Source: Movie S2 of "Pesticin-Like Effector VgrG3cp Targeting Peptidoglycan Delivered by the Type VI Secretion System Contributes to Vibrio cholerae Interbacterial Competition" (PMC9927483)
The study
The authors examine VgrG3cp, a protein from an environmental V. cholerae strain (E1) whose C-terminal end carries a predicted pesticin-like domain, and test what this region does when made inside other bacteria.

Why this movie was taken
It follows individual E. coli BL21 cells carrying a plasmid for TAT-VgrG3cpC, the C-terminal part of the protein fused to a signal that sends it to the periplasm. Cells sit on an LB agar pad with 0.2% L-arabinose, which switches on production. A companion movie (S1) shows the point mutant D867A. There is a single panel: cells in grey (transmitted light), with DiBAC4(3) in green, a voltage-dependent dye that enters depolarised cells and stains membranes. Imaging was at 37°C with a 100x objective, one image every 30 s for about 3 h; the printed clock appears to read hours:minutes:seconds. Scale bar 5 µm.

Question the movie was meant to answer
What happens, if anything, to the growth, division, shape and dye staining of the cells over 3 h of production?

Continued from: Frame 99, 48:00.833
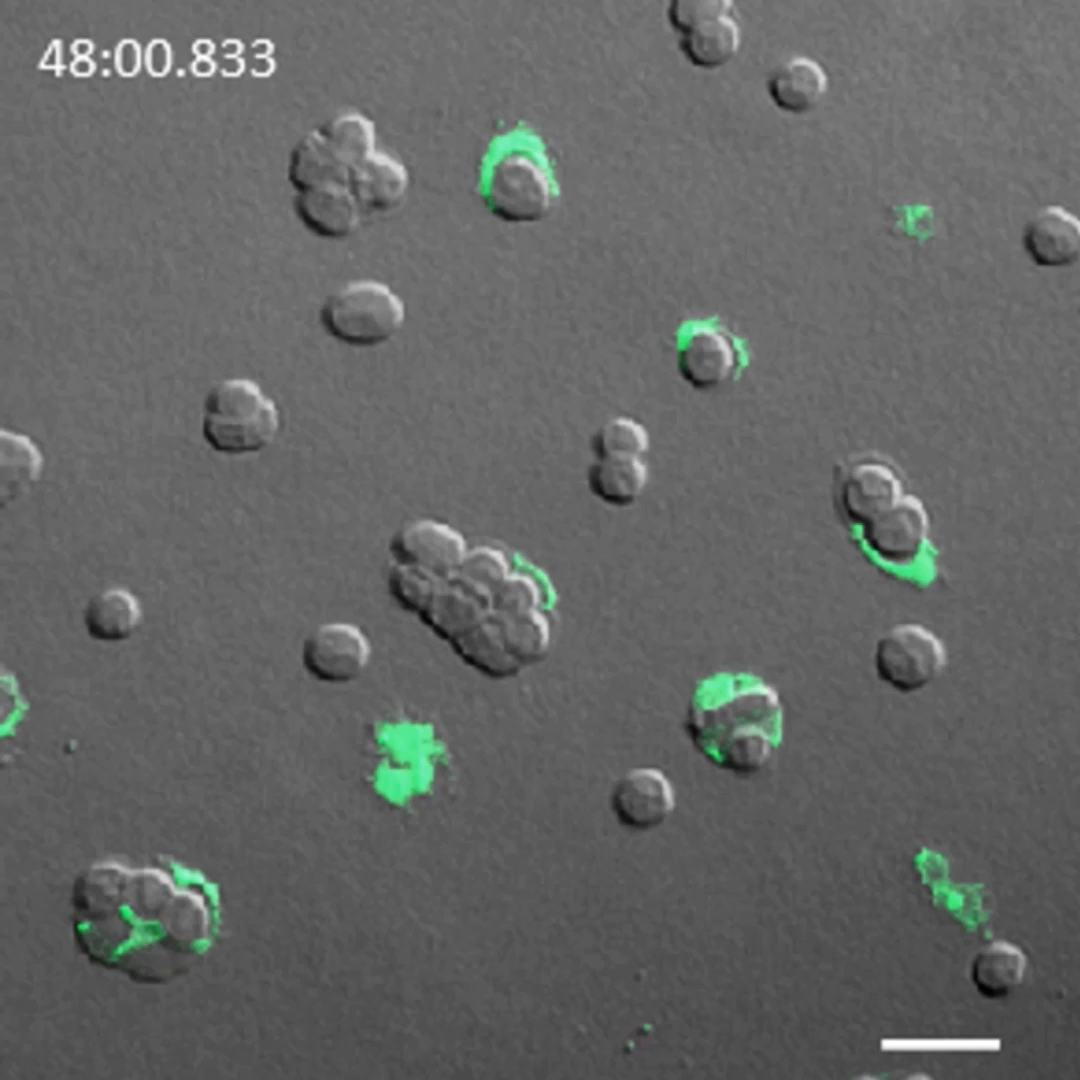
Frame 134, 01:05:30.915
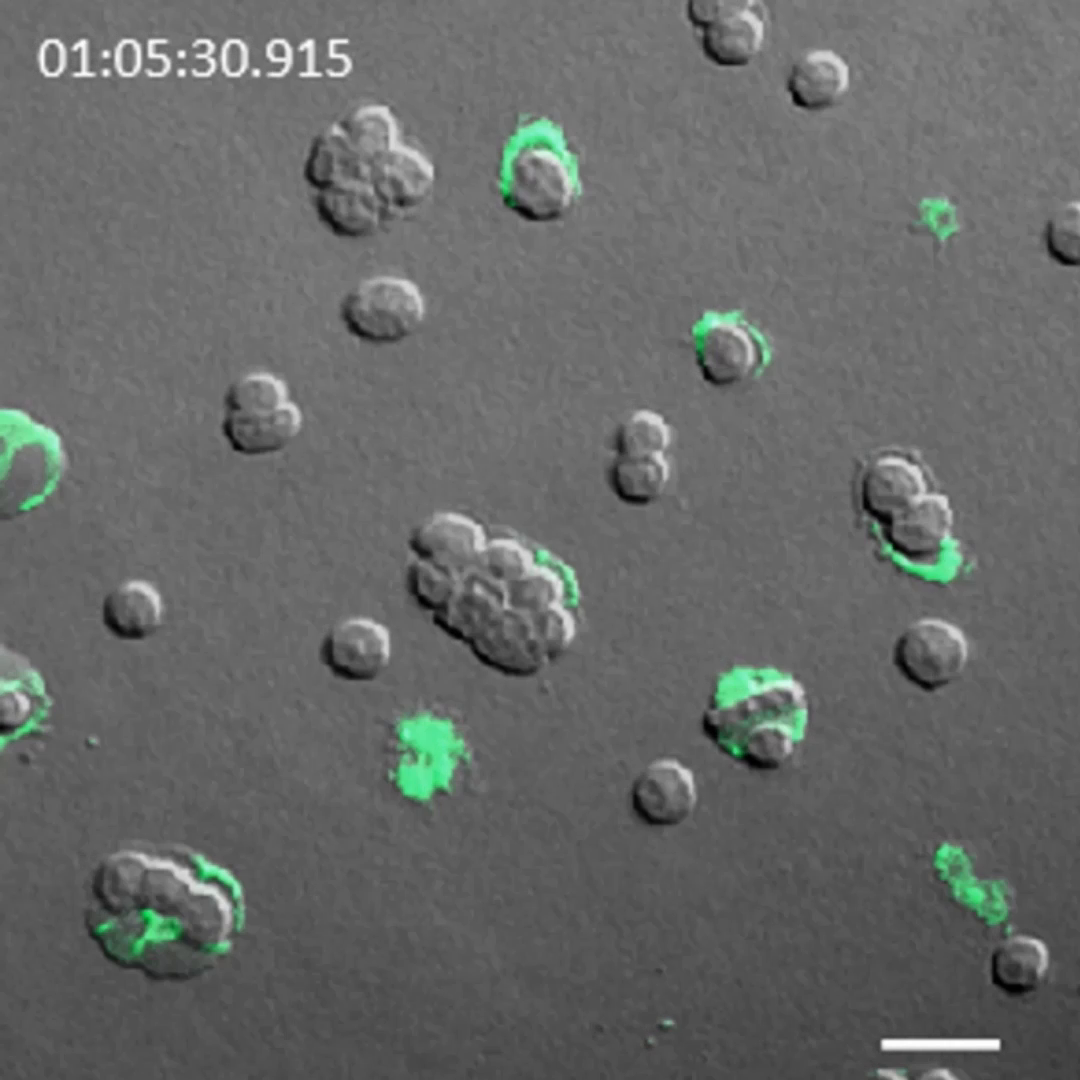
A fourth envelope fails. The large cell at the left margin keeps its relief and excludes dye until 62.5 min, and by 63.5 min it is a broader, pale body with DiBAC4(3) across much of it and along its border. Turgor probably tore a weakened envelope after a long stable phase, as in the earlier lyses.

In the lower-left cluster, the small cell remains a flat, lightly stained ghost merging with the larger one beside it. Its three surviving neighbours still exclude dye, although a thin pale rim now stands off from them. A similar shell surrounds the pair beside the dye crescent, so some survivors may sit inside outer-membrane material, either their own or left by lysed neighbours.

Elsewhere no pair separates and girth increases only slightly. Inner contours look clearer in the free oval cell and clustered spheres, but the contrast of the whole image has risen meanwhile, so vacuoles or infolded inner membrane remain only a possibility in these still-energised cells.

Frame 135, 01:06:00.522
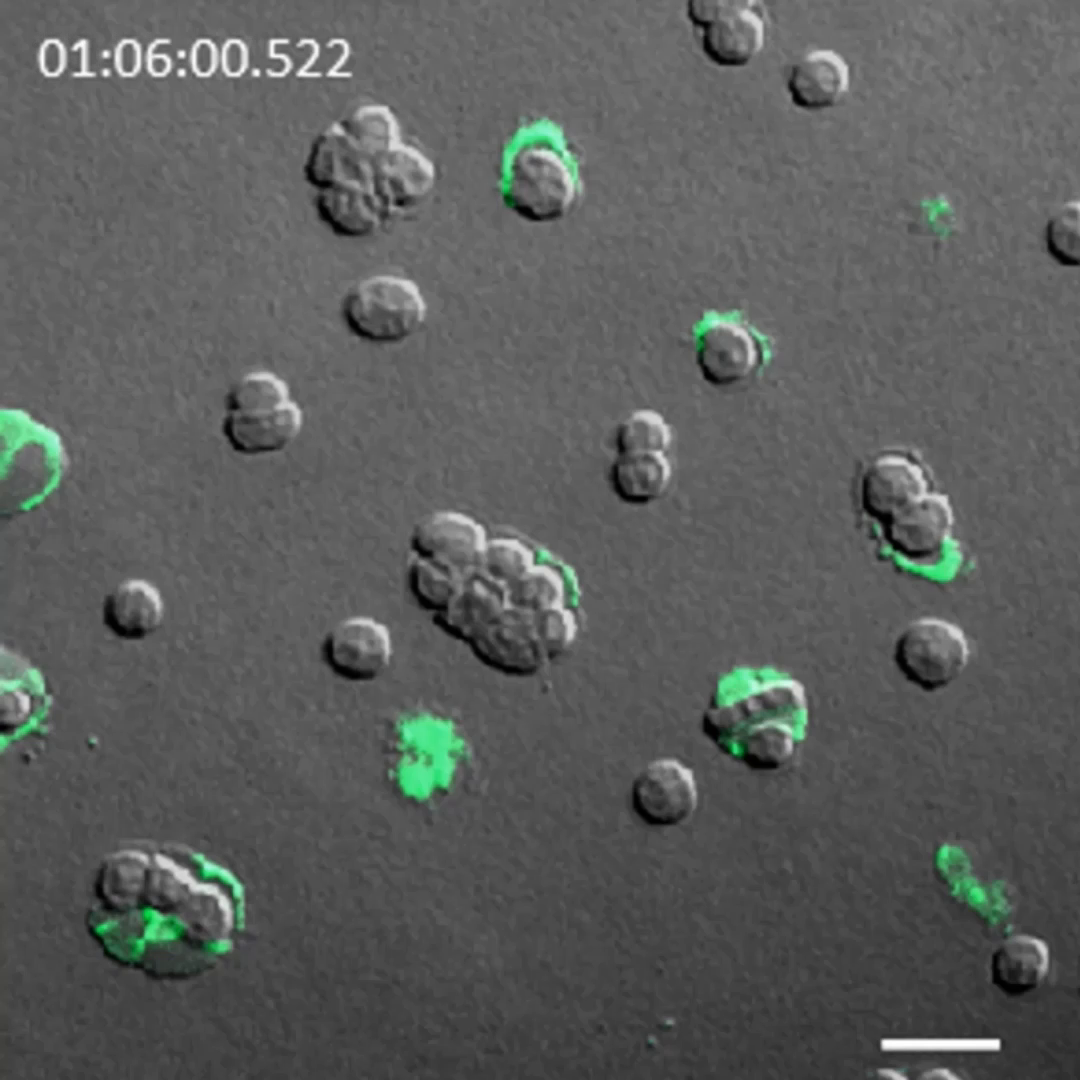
No further envelope fails in these 30 s: the surviving spheres, pairs and free oval cell keep their outlines and still exclude DiBAC4(3), so their inner membranes remain energised. No pair separates. The cell that lysed at the left margin holds its broad, dye-lined form rather than collapsing further, so its rupture was quick and the emptied envelope is, for now, stable, probably supported by outer membrane and whatever wall remains.

In the lower-left cluster, dye fills slightly more of the ghost's left side, while the three neighbours stay unstained. Elsewhere the small star-shaped remnant and the collapsed rod dim. Dye gained in one place and lost in others within one image suggests a small focus change, not fresh leakage. Relief sharpens over the whole field because image contrast steps up, and the contours inside several spheres change with it, for example a ring in one sphere near the mixed cluster. Such contours are therefore weak evidence for vacuoles or infolded membrane, though real internal structure remains possible.

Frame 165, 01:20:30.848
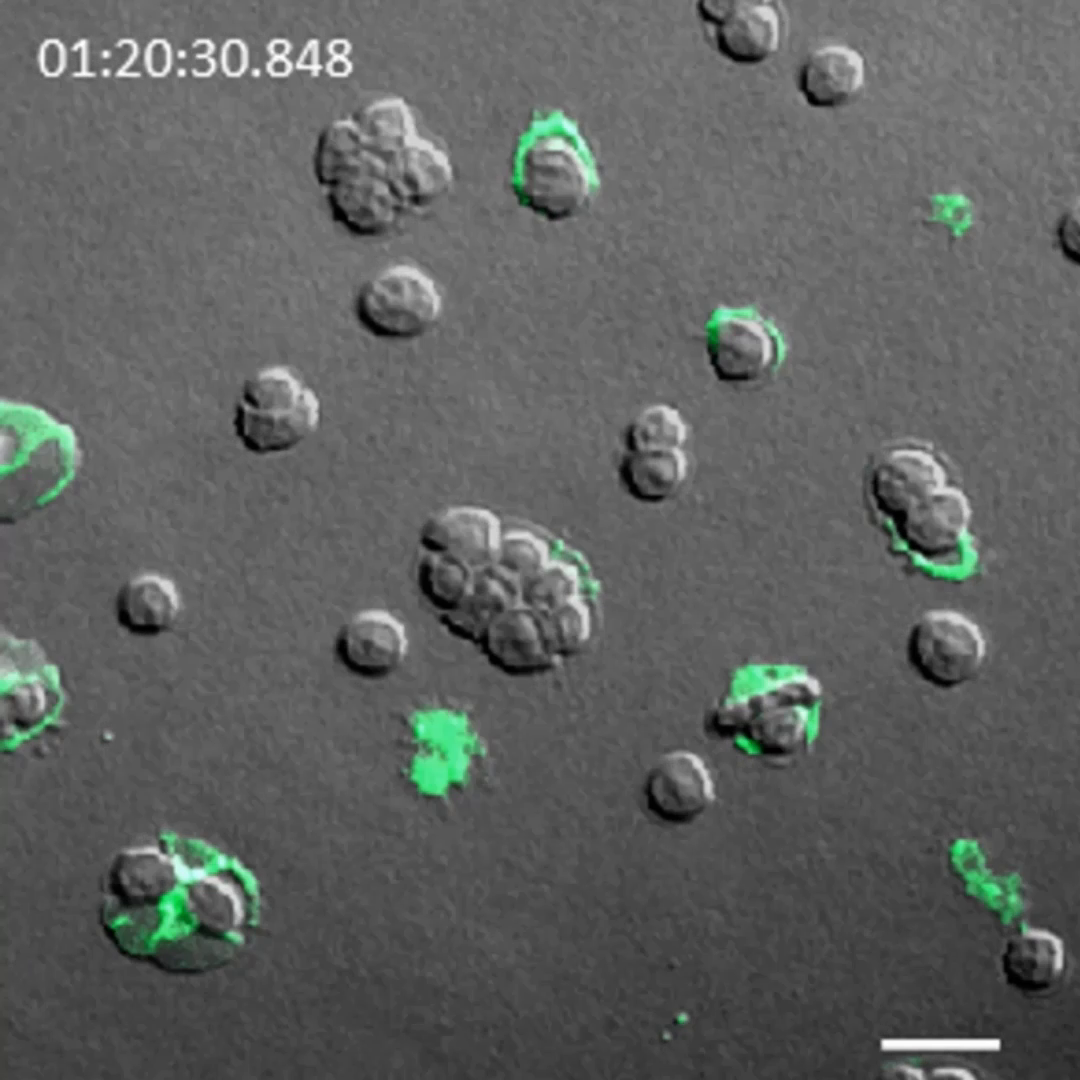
A fifth envelope fails, again after a long stable phase. In the lower-left cluster, the three surviving cells round into distinct beads between 75.5 and 76.5 min. The middle one keeps its relief at 78.5 min, but by 79.5 min it has gone and DiBAC4(3) fills its place and the space above it. Its neighbours still exclude dye despite touching three lysed cells, so each cell probably fails when its own wall can no longer hold turgor.

In the mixed cluster, also between 75.5 and 76.5 min, the sphere moves up against the narrow body, the faintly stained ghost that lay between them is no longer visible, and the narrow body, already beaded, shifts and kinks. It takes up no obvious dye, so this may be deformation by its neighbour closing over a collapsed envelope, or movement of an already inert cell.

Elsewhere growth goes on without separation: the free oval cell is broader, and cells in the large cluster bulge into rounder units. Thin shells stand off from this cluster and the pair beside the dye crescent, consistent with outer-membrane material around energised cells, though rising image contrast makes them easier to see.

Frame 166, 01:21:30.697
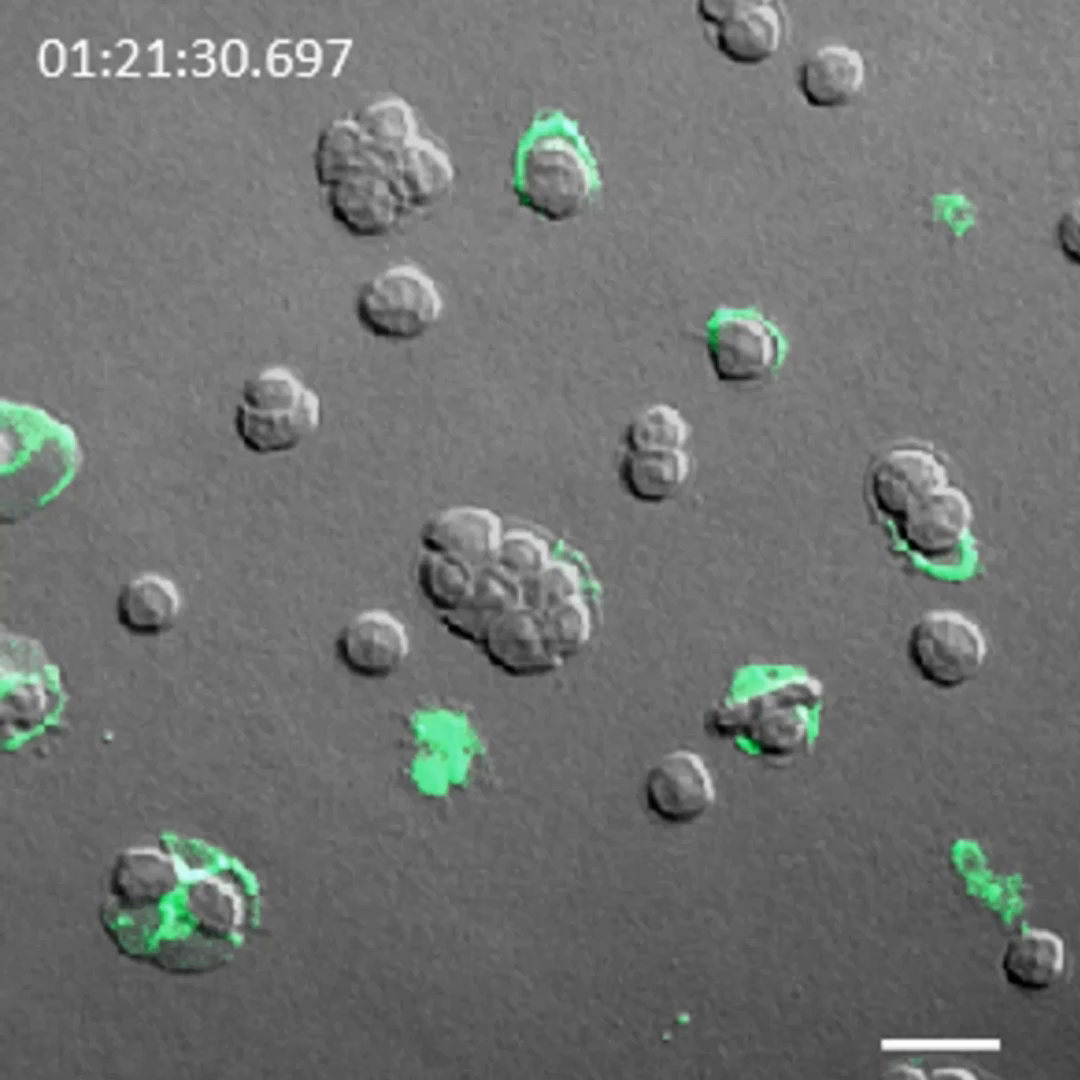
The system does not visibly change over this minute: no further envelope fails, no pair separates, and the spheres and free oval cell still exclude DiBAC4(3), so their inner membranes remain energised.

The most informative place is the lower-left cluster just after its latest lysis. The two survivors keep their relief and unstained interiors although dye-bound membrane from the dead cell lies directly between them. Contact with lysed contents therefore does not depolarise a neighbour within 2 to 3 min, which fits failure set by each cell's own wall, though a delayed effect is still possible. The emptied envelopes beside them keep smooth, rounded outlines rather than fragmenting, so some outer membrane or residual wall probably still holds them together.

In the mixed cluster, the kinked narrow body neither recovers nor clearly takes up dye, which leaves its state unresolved. Slight differences in dye strength among the remnants are within flicker.

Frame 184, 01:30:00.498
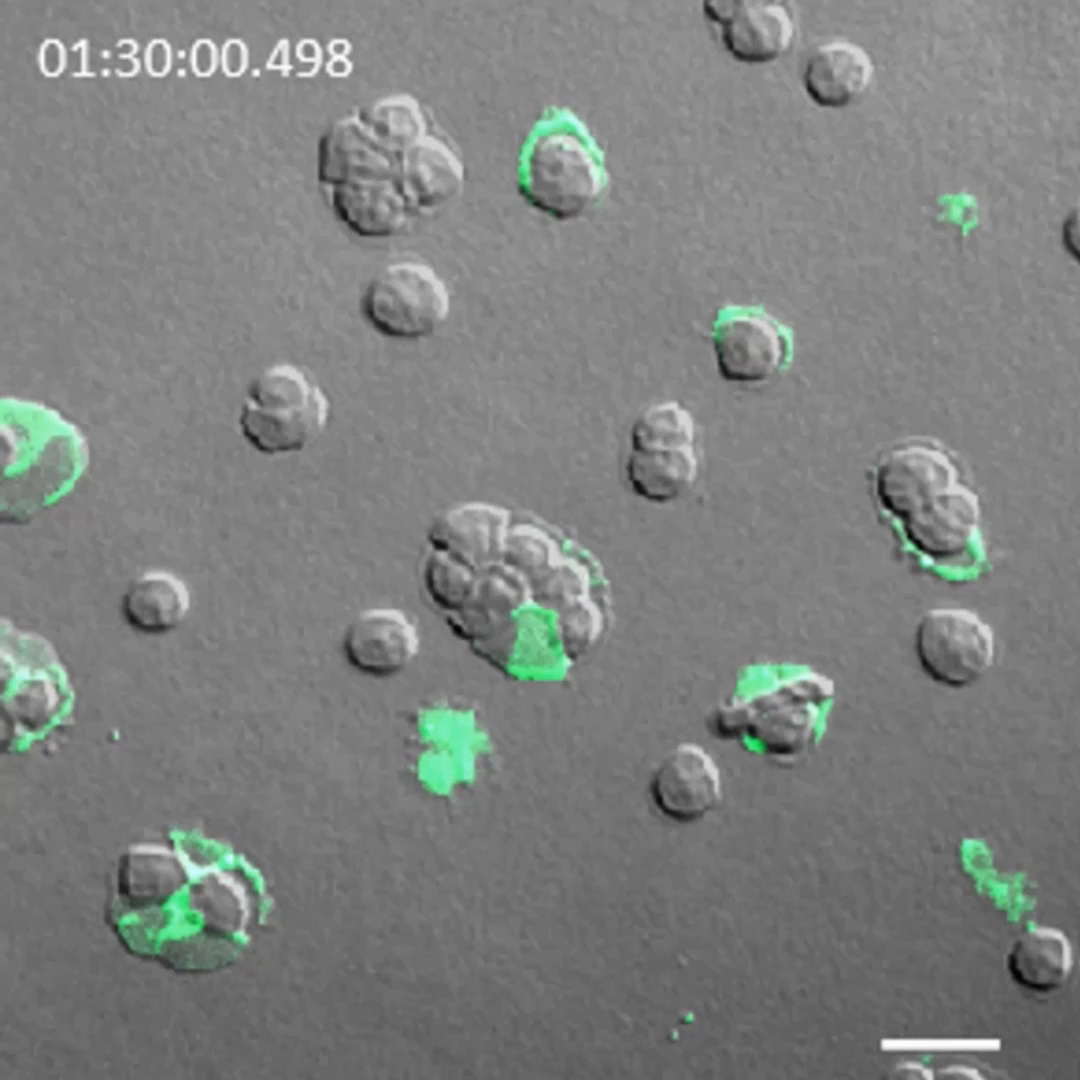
Another envelope fails, this time the first in the large central cluster. Its bottom cell keeps its relief and excludes DiBAC4(3) until 1:29:30, then within 30 s loses its rounded surface and a straight-sided wedge there fills with dye. A strip beside the wedge goes flat and pale in the same step with hardly any dye, so the dead area, nearly 4 µm wide, is broader than the roughly 2.5 µm cell. Either its emptied envelope spread between the neighbours, or a second cell went with it. The wedge's straight sides are as expected if turgor was lost and the slack envelope now takes its shape from the cells around it. No gradual staining precedes the failure, which again favours sudden rupture over a slow leak.

The other touching neighbours still exclude dye. So do the two survivors in the lower-left cluster, now about 11 min after the cell between them lysed, which makes a short-delayed effect of lysed contents less likely.

Elsewhere the pairs and the free oval cell broaden slightly without separating, so growth continues while division remains blocked.

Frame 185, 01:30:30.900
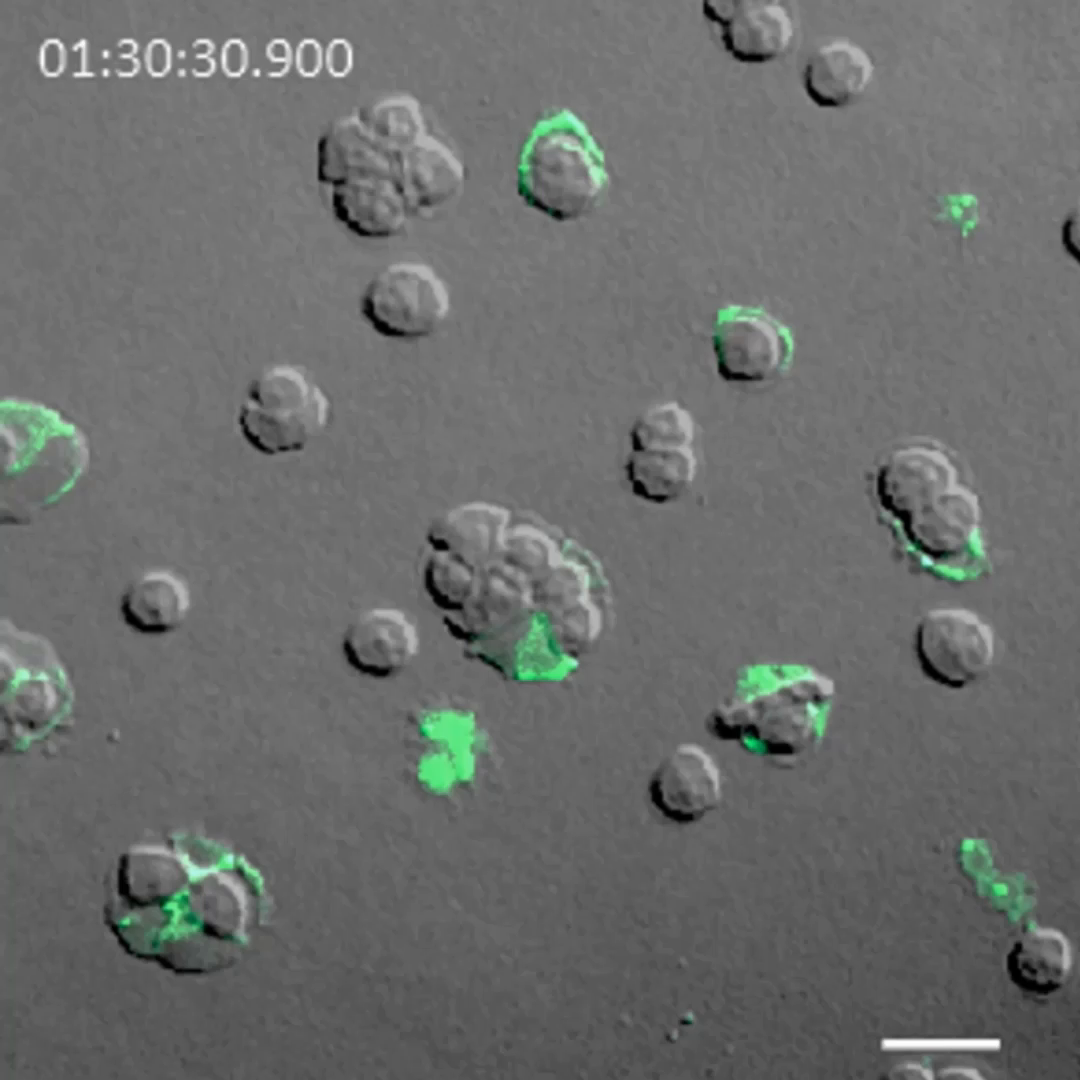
No further cell clearly fails in these 30 s; the newly lysed area in the large central cluster is still taking up dye. The strip beside the stained wedge, already flat when the wedge appeared, now shows a faint DiBAC4(3) haze, while some remnants elsewhere dim and others brighten. The gain is therefore probably real: dye is reaching exposed membrane in an envelope that lost its contents half a minute or more ago. Whether strip and wedge belong to one spread-out cell or two is still unclear.

The stained part of the wedge narrows to a pointed triangle, but a pale outline still marks its former width, and the image darkens as a whole at the same moment. This is better read as a change in which membrane shows above the dye cut-off than as neighbours bulging inward within 30 s. Those neighbours keep their relief and exclude the dye, so they remain energised.

The lower-left survivors, the pairs and the free spheres do not visibly change, and no pair separates.

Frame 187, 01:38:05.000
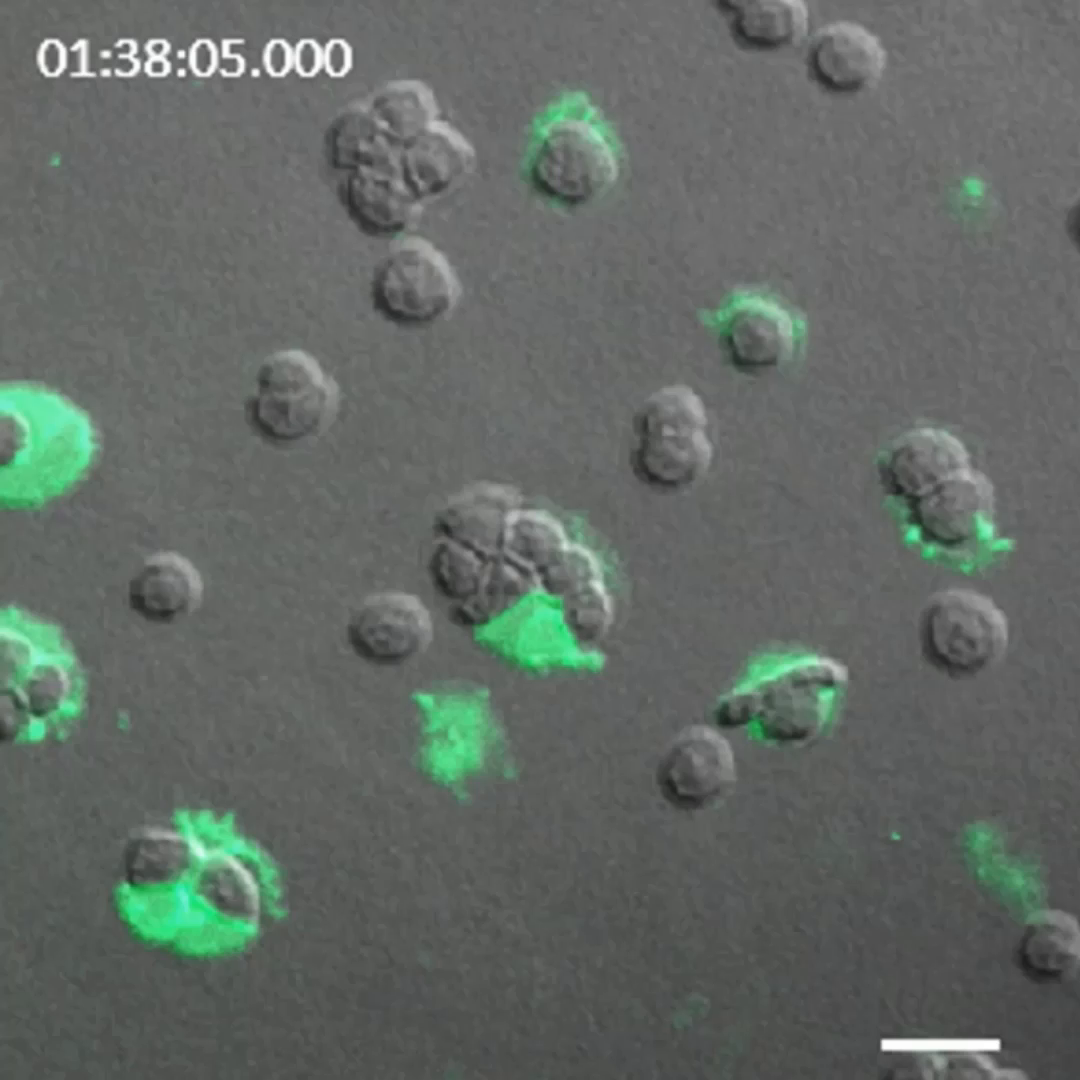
Sealed cells hold out across this longer gap between images: no cell that excluded DiBAC4(3) at its start clearly floods, and no pair separates. Dye now fills envelopes that had already lysed, including the left-margin ghost and the lower-left cluster. It does so in all of them at once, after imaging paused for 7 min and resumed with lower contrast and a more sensitive dye display. Part of the gain is therefore a display change. The ghosts probably held dye-binding membrane throughout, and earlier border-only staining showed only its brightest parts.

In the large central cluster, stain now covers both the wedge and the flat strip beside it, confirming loss of contents across that area, from one cell or two. The remaining neighbours stay unstained, as do both lower-left survivors, about 19 min after the cell between them lysed. Even prolonged contact with a ghost does not depolarise them. The free oval cell, now rounder and broader, nearly touches the upper cluster, consistent with slow growth without division.

